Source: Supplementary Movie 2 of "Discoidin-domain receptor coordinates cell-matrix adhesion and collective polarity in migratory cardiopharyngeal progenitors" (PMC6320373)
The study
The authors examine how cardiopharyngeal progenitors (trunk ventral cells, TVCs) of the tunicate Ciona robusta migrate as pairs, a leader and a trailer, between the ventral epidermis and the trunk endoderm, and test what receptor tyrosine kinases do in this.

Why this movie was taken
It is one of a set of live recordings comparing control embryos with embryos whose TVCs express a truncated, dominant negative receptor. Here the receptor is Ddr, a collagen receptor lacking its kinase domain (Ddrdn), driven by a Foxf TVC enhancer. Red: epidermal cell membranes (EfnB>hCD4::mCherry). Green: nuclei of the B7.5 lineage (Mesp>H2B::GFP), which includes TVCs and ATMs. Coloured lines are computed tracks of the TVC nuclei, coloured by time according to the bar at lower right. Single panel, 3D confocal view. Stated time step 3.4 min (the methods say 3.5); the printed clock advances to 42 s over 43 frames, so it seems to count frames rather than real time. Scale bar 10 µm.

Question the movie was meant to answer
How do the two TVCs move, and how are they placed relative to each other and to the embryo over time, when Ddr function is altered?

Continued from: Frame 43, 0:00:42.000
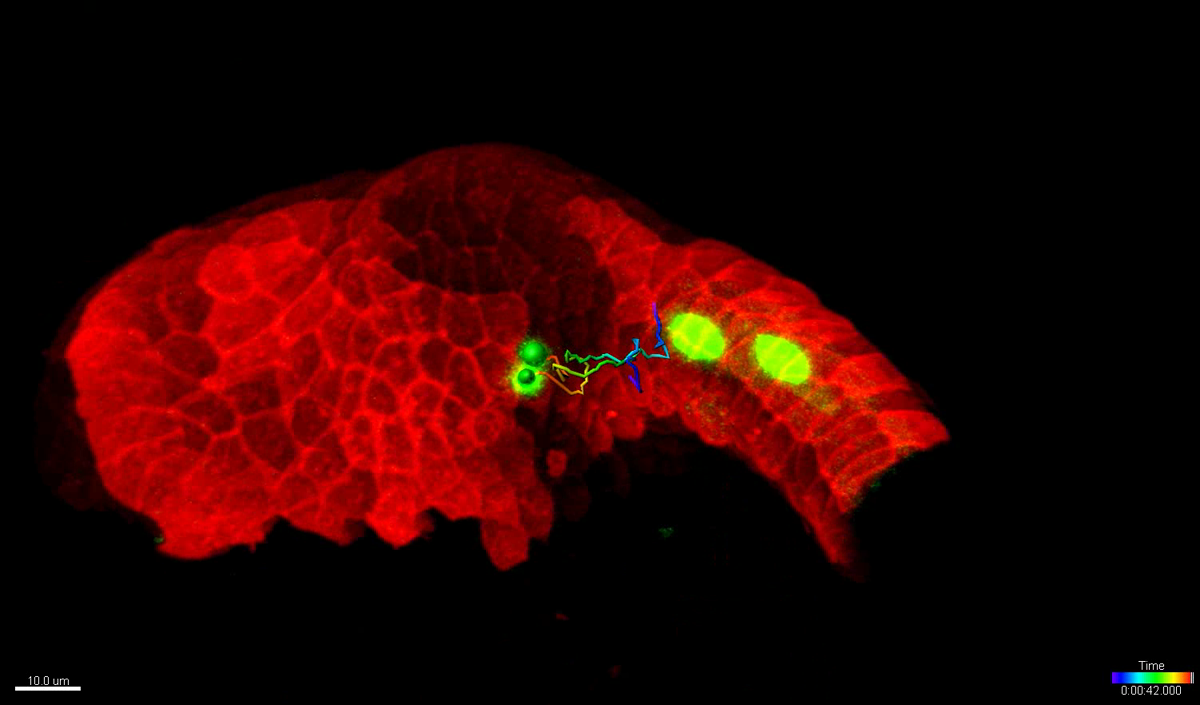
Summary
Two cardiopharyngeal progenitors (TVCs) leave their ATM sisters and probably crawl forward beneath the epidermis, using matrix grip and mutual contact. Neither is visible here, because only nuclei and epidermis are labelled. Times assume 3.4 min per frame.

From clock 0 to 6 (about 20 min), the TVC nuclei converge from 11 to 6 µm. They then rearrange with little progress until 12 (about 41 min). From 12 to 24 (to about 82 min), they advance as leader and trailer, roughly in single file. After 24, the leader stalls and the trailer catches up, passing it around 29 and lying some 4 µm ahead at 34 (about 116 min). The original leader regains the front by 39 (about 133 min), draws about 3 µm ahead, and is nearly caught again in the last interval. At 42 (about 143 min) the cells lie almost abreast, having advanced some 16–19 µm.

Meanwhile, the epidermis undergoes a wave of divisions, the trunk front extends, and the tail bends and rolls. The ATMs stay behind, so the TVCs' advance combines crawling with some embryo lengthening.

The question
With Ddrdn driven in the TVCs, the pair still assembles, moves anteriorly and stays together, but does not keep a stable order. Frames 12 and 24 show a clear leader, at 34 the former trailer is ahead, and at 42 neither cell clearly leads. In the paper's control movie (Supplementary Movie 1) the same cell leads throughout, about one pair-length ahead along the path. Other work agrees: unperturbed TVCs stay committed to their places, and Ddrdn alters integrin-mediated adhesion and abolishes the pair's polarization (PMC8700272). This fits a role for Ddr in maintaining leader–trailer polarity or matrix grip more than in motility itself.

The movie answers the question partly. It describes path and placement well, but it is one embryo against one control, which differ in view and perhaps in starting stage. Their scale bars make similar-looking ATM nuclei differ markedly in size, so order can be compared between them more safely than speed or spacing. Rolling in projection may exaggerate the crossings, and depth relative to epidermis and endoderm cannot be judged.

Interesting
1. The TVCs remain close, about 3–6 µm apart once assembled, while exchanging positions and stalling independently. Cohesion may therefore be separable from polarity. The spacing is clear; the mechanism is a guess. Membrane and adhesion markers, and ablation of one TVC, would test whether contact or confinement holds them together.

2. The ATM nuclei, initially arranged across the embryo, end in line along the tail and become oval (0, 24, 42). The control's ATM nuclei do the same, so this is probably normal tail formation, not an effect of Ddrdn. Ciona tail muscle is reported to lengthen by cell elongation without intercalation (PMC1934933), so elongation and tail bending are the likelier causes than cells trading places. ATM membrane labelling and tracking relative to neighbouring notochord would separate these.

3. Rounded epidermal cells around 12 split into smaller, packed cells by 24, first anteriorly, then around the TVCs' path and near the tail base. This is a patterned mitotic wave; the control's trunk epidermis also becomes smaller-celled early on, so it is probably normal. It might change the surface the TVCs crawl along. Histone and matrix reporters, with epidermis-specific division block, would test this.

